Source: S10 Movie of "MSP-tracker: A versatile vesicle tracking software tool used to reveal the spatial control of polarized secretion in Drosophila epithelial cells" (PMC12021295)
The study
The authors film secretory cargoes in living follicle cells, the epithelium of Drosophila egg chambers, dissected and kept in culture medium. They use the RUSH system: a tagged cargo is held in the endoplasmic reticulum by a streptavidin hook, and adding biotin releases it as a synchronous wave.

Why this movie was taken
It is a drug test of the motor protein dynein. The cargo is Cadherin 99c (Cad99c), a transmembrane protein that normally localizes to the apical microvilli. It is expressed as SBP-Halo-Cad99c and labelled with the dye Halo-JF646, shown in greyscale; this is the only marker. Ciliobrevin D, a dynein inhibitor, was added 10 min after biotin. Single panel, opening with a text card. Images were taken every 5 min; the printed clock is time since biotin addition and the last frame reads 40 min. No scale bar, egg chamber stage or apical/basal orientation is given, and there is no untreated control in this file.

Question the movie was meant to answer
Where is Cad99c in the cells over time after its release, when dynein is inhibited partway through?

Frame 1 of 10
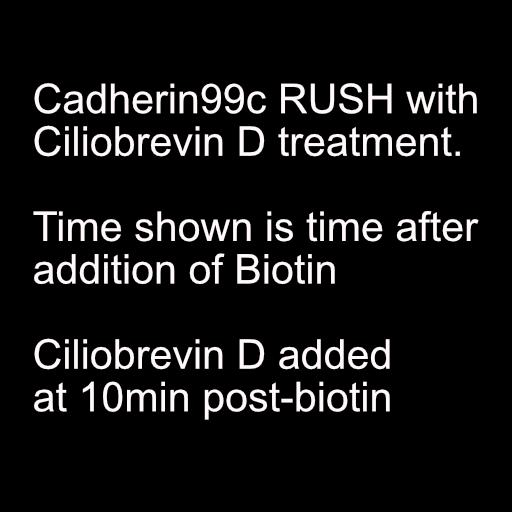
Follicle cells form a single-layered epithelium around the Drosophila germline, with their apical surfaces facing the oocyte and their basal surfaces on the outer basement membrane. Cad99c, a transmembrane cadherin, normally ends up in their apical microvilli. To get there it must be exported from the ER, pass through the Golgi and ride carriers to the apical membrane. In the RUSH system the streptavidin hook holds SBP-Halo-Cad99c in the ER until biotin competes it off, so the JF646 signal should report one synchronous wave of cargo.

In many epithelia, including this one, microtubule minus ends lie mostly apically, so the minus-end motor dynein is a good candidate for carrying Cad99c carriers toward the apical side. Ciliobrevin D inhibits dynein's ATPase. Adding it at 10 min, as the card states, leaves the motor working during early ER exit and should mainly test later steps, although dynein also helps position the Golgi and move ER-to-Golgi carriers. If apical delivery depends on dynein, Cad99c should linger in the cytoplasm or go elsewhere.

This frame is only the title card, so it shows no cells and says nothing yet about where Cad99c is. Before biotin, the cargo is expected to be in the ER.

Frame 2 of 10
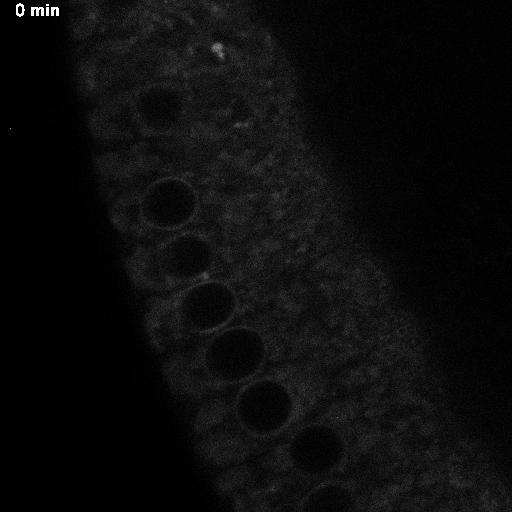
The follicle cells hold Cad99c in the ER at 0 min, as the streptavidin hook should. The cargo forms a dim, mottled network through the whole cytoplasm and thin rings around the dark nuclei, which fits the ER, since the outer nuclear envelope is continuous with it. Neither surface of the epithelium carries a bright line of Cad99c, so little, if any, has escaped to the plasma membrane. The dark gaps between neighbouring cells likewise suggest little lateral cargo.

A few brighter spots could be leaked cargo, lysosomes or dye aggregates; one frame cannot separate these. The nuclei sit in a row nearer one surface, leaving a deep cytoplasm on the other side. That nuclear side is probably basal, as nuclei in columnar follicle cells often lie there, but this is provisional until Cad99c itself marks a surface. Dynein has not yet been inhibited, so this is the pre-drug starting state.

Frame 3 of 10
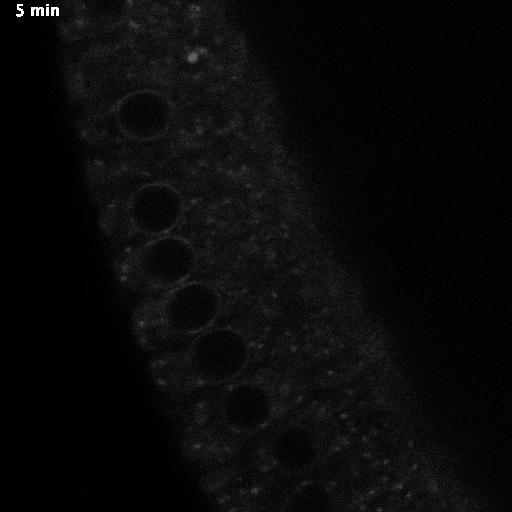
Cad99c has begun leaving the general ER network and gathering at discrete sites, the first sign that biotin has freed it from the hook. By 5 min small, still dim puncta stand out of the mottled network on both sides of the nuclei, densest in the deep cytoplasm of one stretch of the epithelium. Most of the cargo is not yet in them: the cytoplasmic haze, though somewhat weaker, still dominates and the rings around the nuclei persist.

The puncta are probably ER exit sites and their adjoining Golgi stacks. Drosophila cells keep these as scattered paired units rather than one central Golgi (PMC3044168), so cargo can concentrate locally without long-range transport. In the study's two-marker movies, released Cad99c partly overlaps the exit-site protein Sec16 at about this time, but a single marker cannot separate exit sites from Golgi or early carriers here. The large bright spot that was present before biotin remains, so it is not a product of release.

Neither surface has gained a line of Cad99c. Ciliobrevin D is not yet present, so this early step occurred with dynein uninhibited.

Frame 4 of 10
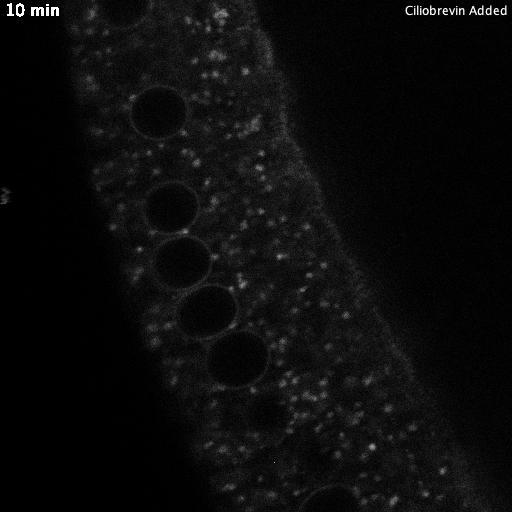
Cad99c is moving out of the ER in bulk and concentrating in Golgi-like structures: the puncta are brighter, larger and better separated than at 5 min, standing out from the surrounding haze about half as strongly again. The rings around the nuclei are still crisp, so export is far from complete. The larger spots are most likely scattered Golgi stacks with their exit sites, filling as cargo enters faster than it leaves; the study identifies the large puncta in untreated cells at this time as Golgi ministacks. They lie on both sides of the nuclei but are more numerous in the deep cytoplasm.

A faint, patchy line of Cad99c edges the surface away from the nuclei, only slightly brighter than the cytoplasm, with no matching line on the nuclear side. It is weak evidence of arrival: in the study's untreated stage 9 movie an equally faint apical line is already there about 1 min after biotin and does not rise until about 14 to 15 min. Some leaked cargo at the apical membrane, shown up by a sharper section, would explain it as well.

Ciliobrevin D is only now being added, so this Golgi filling occurred with dynein uninhibited. The apical wave was probably not yet due.

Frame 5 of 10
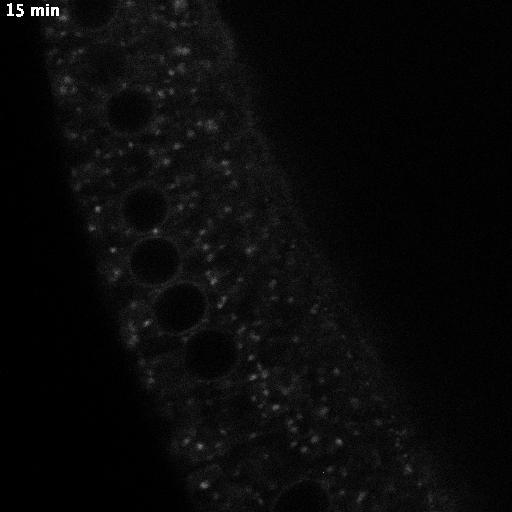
Cad99c is still held mostly in the Golgi-like puncta five minutes after ciliobrevin D was added, with no clear advance toward the apical surface. Many puncta keep their places relative to the nuclei and to one another: the spot wedged between two neighbouring nuclei, a pair in the deep cytoplasm and a larger cluster nearby can all be matched to 10 min. About half of the brightest puncta can be matched in this way, a larger share than survives five minutes in the study's untreated stage 9 cells, so many here may be resident Golgi stacks and exit sites, although fast carriers could pass unseen between frames.

The rings around the nuclei are fainter, as continued ER export would predict, but the nuclei are also smaller in section, so a change in focal plane probably contributes. The same caution applies to the faint apical line, which has weakened rather than grown.

Holding at the Golgi is not yet abnormal. In that untreated movie the cells are also full of bright puncta at this time and the apical line is only just starting to rise, so this frame is too early to show whether losing dynein delays delivery.

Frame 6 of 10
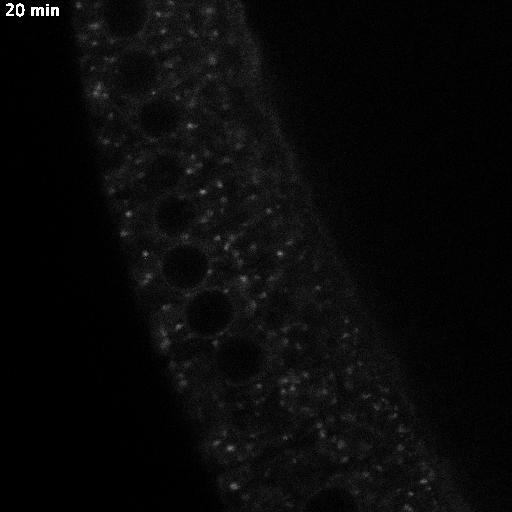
Cad99c still sits mainly in scattered cytoplasmic puncta ten minutes into ciliobrevin D, and it has now missed its normal arrival. In the study's untreated stage 9 movie the apical line is already about two and a half times as bright as the cytoplasm at 20 min; here the apical edge is faint, patchy and no brighter than the cytoplasm. This is the first frame in which delivery looks blocked or delayed, as expected if dynein is needed, although the two egg chambers may differ in stage.

The puncta between the nuclei and the basal surface are the steadiest: nearly nine in ten of the brightest can be matched to 15 min, as resident Golgi units would be. Puncta nearer the apical side match less often, through movement, remodelling or a changing section, and five-minute gaps cannot show directed travel.

Not all of the puncta need be Golgi. Cad99c normally passes through Rab11 endosomes, which dynein helps place apically in these cells, and dynein knockdown leaves them in the cytoplasm (PMC4958304). Such stranded endosomes would look the same with this one marker.

The rings around some nuclei are fainter, but these nuclei are also less sharply sectioned, so ER emptying is only one explanation.

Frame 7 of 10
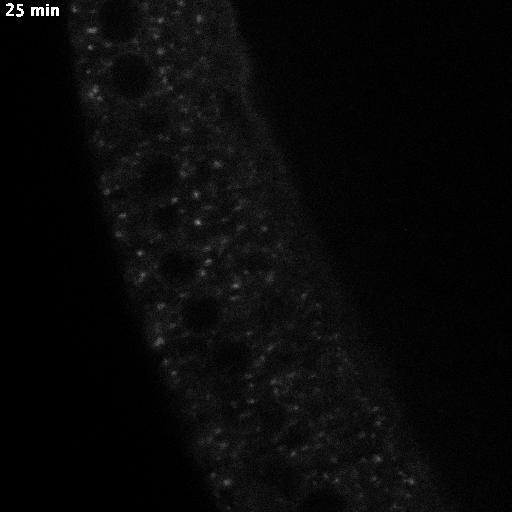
Cad99c remains mostly in the scattered puncta fifteen minutes into ciliobrevin D, with still no wave reaching the apical surface. The gap from normal transport has widened: in the study's untreated stage 9 movie the apical line reaches about three times the cytoplasmic brightness by 25 min, whereas these cells keep only a faint line in part of the epithelium, no stronger than before.

Between the nuclei and the basal surface, the same string of four puncta and a nearby cluster persist with nearly unchanged spacing, now traceable across several frames. These are probably Golgi units that are still receiving cargo or have not yet emptied. In the deep cytoplasm about half of the bright puncta can be matched to 20 min; the rest have appeared, faded or shifted, including one bright punctum beside a nucleus. It could be a carrier, a remodelled Golgi unit or one that entered focus.

The section is itself changing: several nuclei are smaller while another has become clearer, and the epithelium is about a fifth thinner in section than at 0 min. A new plane through the tissue is the likeliest reason, though shortening of the cells is possible. The weaker nuclear rings therefore cannot be read simply as ER emptying, but a new plane would still cross the apical surface and would not hide a strong line there.

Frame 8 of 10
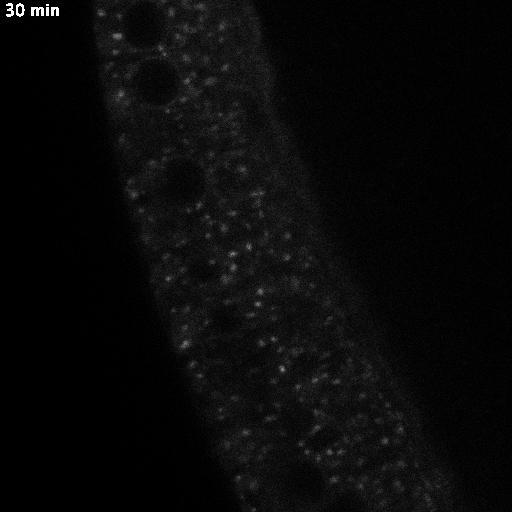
Cad99c is still held in cytoplasmic puncta twenty minutes into ciliobrevin D, and no delivery wave has reached the apical surface. At 30 min the untreated stage 9 cells of this study carry an apical line more than twice as bright as their cytoplasm; here the edge is slightly dimmer than the cytoplasm. Delivery has not merely slipped by a few minutes: the untreated line was rising by 16 min.

Once the tissue's drift is allowed for, about seven in ten of the brightest puncta return to their places at 25 min, including a pair in line in the deep cytoplasm and a spot well apical of another nucleus. In untreated cells only about a third do so over five minutes, so cargo-bearing structures are exchanging or moving much less than normal.

Toward the basal surface, the lowest punctum of the four-member string remains clear but the others have dimmed, while a cluster and pair farther along persist. The dimming could mean that those Golgi units are emptying, but nearby nuclei have also faded, so a changed section is equally plausible.

Prolonged retention fits impaired post-Golgi delivery. The untreated movie makes slow normal transit unlikely, but cannot show that dynein, rather than another effect of the drug, is responsible.

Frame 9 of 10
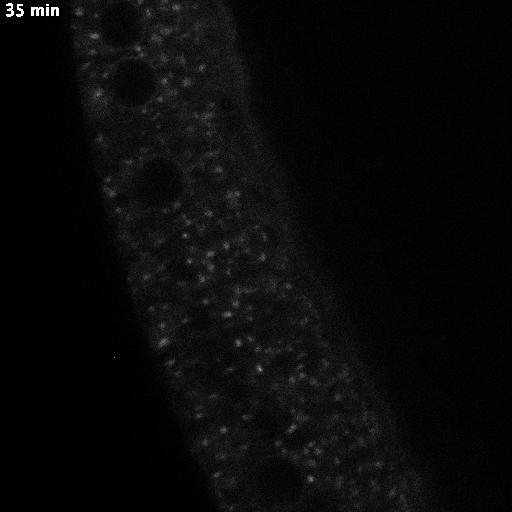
Cad99c remains held in cytoplasmic puncta twenty-five minutes into ciliobrevin D, and the pattern is strikingly static. Once the tissue's sideways drift is allowed for, about nine in ten of the brightest puncta return to their positions at 30 min, on the basal and apical sides of the nuclei alike. In the study's untreated stage 9 cells only about a third do so over five minutes. Steadier focus helps here, as the section has stopped changing, but the difference is large. No population of puncta advances toward the apical side.

This stability fits Golgi units still loaded with cargo, or Rab11 endosomes stranded without dynein; one marker cannot separate them. Fast carriers could also be missed between frames.

The apical edge carries only diffuse, weak signal, and in several cells the zone just beneath it is poor in puncta. In untreated cells small subapical puncta, which the study identifies as Rab11 recycling endosomes, are present from 15 min. Their scarcity suggests that cargo is stopped before the subapical endosomes, not only at final fusion, although some fine puncta lie near the surface in one stretch of the epithelium.

The nuclear rings are barely visible even around nuclei cut near full width, so the ER has probably lost much of its cargo.

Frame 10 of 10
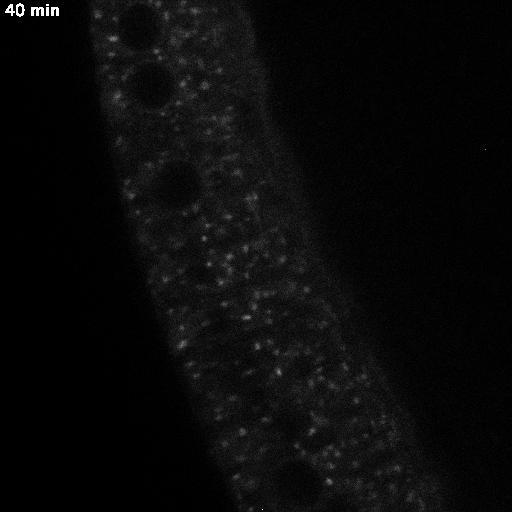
Cad99c ends the movie still held in scattered cytoplasmic puncta, thirty minutes into ciliobrevin D. The epithelium has drifted almost as a rigid sheet since 35 min. Once that is allowed for, nearly all of the brightest puncta (about 97%) overlay their earlier positions, including the basal spots beside the nuclei, the close pair in the deep cytoplasm and the cluster apical of it. In the study's untreated stage 9 cells only about a third do so over five minutes. Traffic of cargo-bearing structures therefore seems to have almost stopped, at least at five-minute sampling. The apical edge remains diffuse and faint, slightly dimmer than the cytoplasm.

Over the whole series, Cad99c left the ER and filled Golgi-like puncta within about 10 min, then failed to make the apical delivery that untreated cells begin at about 15 min and have made strong by 20 to 25 min. This fits a need for dynein in moving cargo from the Golgi toward the apical side, probably through Rab11 endosomes. The near-complete standstill is broader than an apical block, so declining tissue health or off-target drug effects remain possible; the specificity of ciliobrevins is still debated (PMC4491617). A vehicle-treated chamber of the same stage, drug washout and a genetic dynein block would separate these.

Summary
Follicle cells make Cad99c in the ER, process it in many scattered Golgi stacks and deliver it to apical microvilli through Rab11 endosomes, which dynein helps place apically (PMC4958304). At 0 min the streptavidin hook held the cargo in a cytoplasmic network and in rings around the nuclei. By 5 min, after biotin release, small puncta stood out of the ER haze on both sides of the nuclei, probably at ER exit sites and adjoining Golgi. By 10 min they were brighter, as expected if cargo was filling the Golgi. Ciliobrevin D was then added to inhibit dynein. From 15 to 40 min Cad99c stayed mainly in puncta and no strong line formed at either surface. In the study's untreated stage 9 movie the apical line starts to rise at about 15 min and is two to three times as bright as the cytoplasm from 20 to 30 min; here it never exceeded about 1.2 times. The puncta became increasingly static, and 97% of the brightest kept their places from 35 to 40 min. The nuclear rings faded, fitting continued ER emptying. The section also changed until about 30 min.

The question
Cad99c moved from the ER (0 min) into scattered, Golgi-like puncta (5 to 10 min) and remained in cytoplasmic puncta until 40 min, with no build-up at the apical surface. The movie answers the location question fairly clearly at the level of ER, puncta and surface: frames 2 to 4 show the release, and frames 5 to 10 the retention. Against the untreated movie, retention becomes abnormal from about 20 min. The apical side is inferred from nuclear position, which matches the untreated cells. Which compartment holds the cargo, Golgi or stranded Rab11 endosomes, is only partly answered, because no marker is present. The cause is also only partly answered: the study's movie of cells with a slow dynein, in which its authors report fewer Cad99c tracks and no apical bias, points the same way, but a stage-matched vehicle control and drug washout are needed to exclude other drug effects.

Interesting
1. Puncta between the nuclei and the basal surface load with Cad99c and persist to 40 min. Golgi units there may process apical cargo that must then travel past the nucleus; alternatively, some may be Rab11 endosomes, which gather basally when follicle-cell microtubules are removed (PMC4958304). The puncta are clear, their identity only probable. Golgi, ER-exit-site and Rab11 markers, with drug washout, would test whether they empty apically.

2. Puncta become almost immobile: 89% of the brightest keep their places from 30 to 35 min and 97% from 35 to 40 min, against about a third over five minutes in untreated cells. Losing dynein may stall both apical and basal movement, since in axons ciliobrevin D slows transport both ways (PMC4491617); failing tissue health would look similar. I am confident of the stability at five-minute sampling, but not of its cause. Second-scale imaging with a Golgi marker, with and without drug and after washout, would separate these.

3. Nuclear rings fade after drug addition while puncta stay bright, so ER export may continue without full dynein activity, perhaps because exit sites adjoin the Golgi. Confidence is moderate: rings are missing late even around nuclei cut near full width, but these are not the same nuclei as at 10 min. Z-stacks measuring ER cargo, with drug added before biotin and dynein knockdown as a parallel test, would check this.

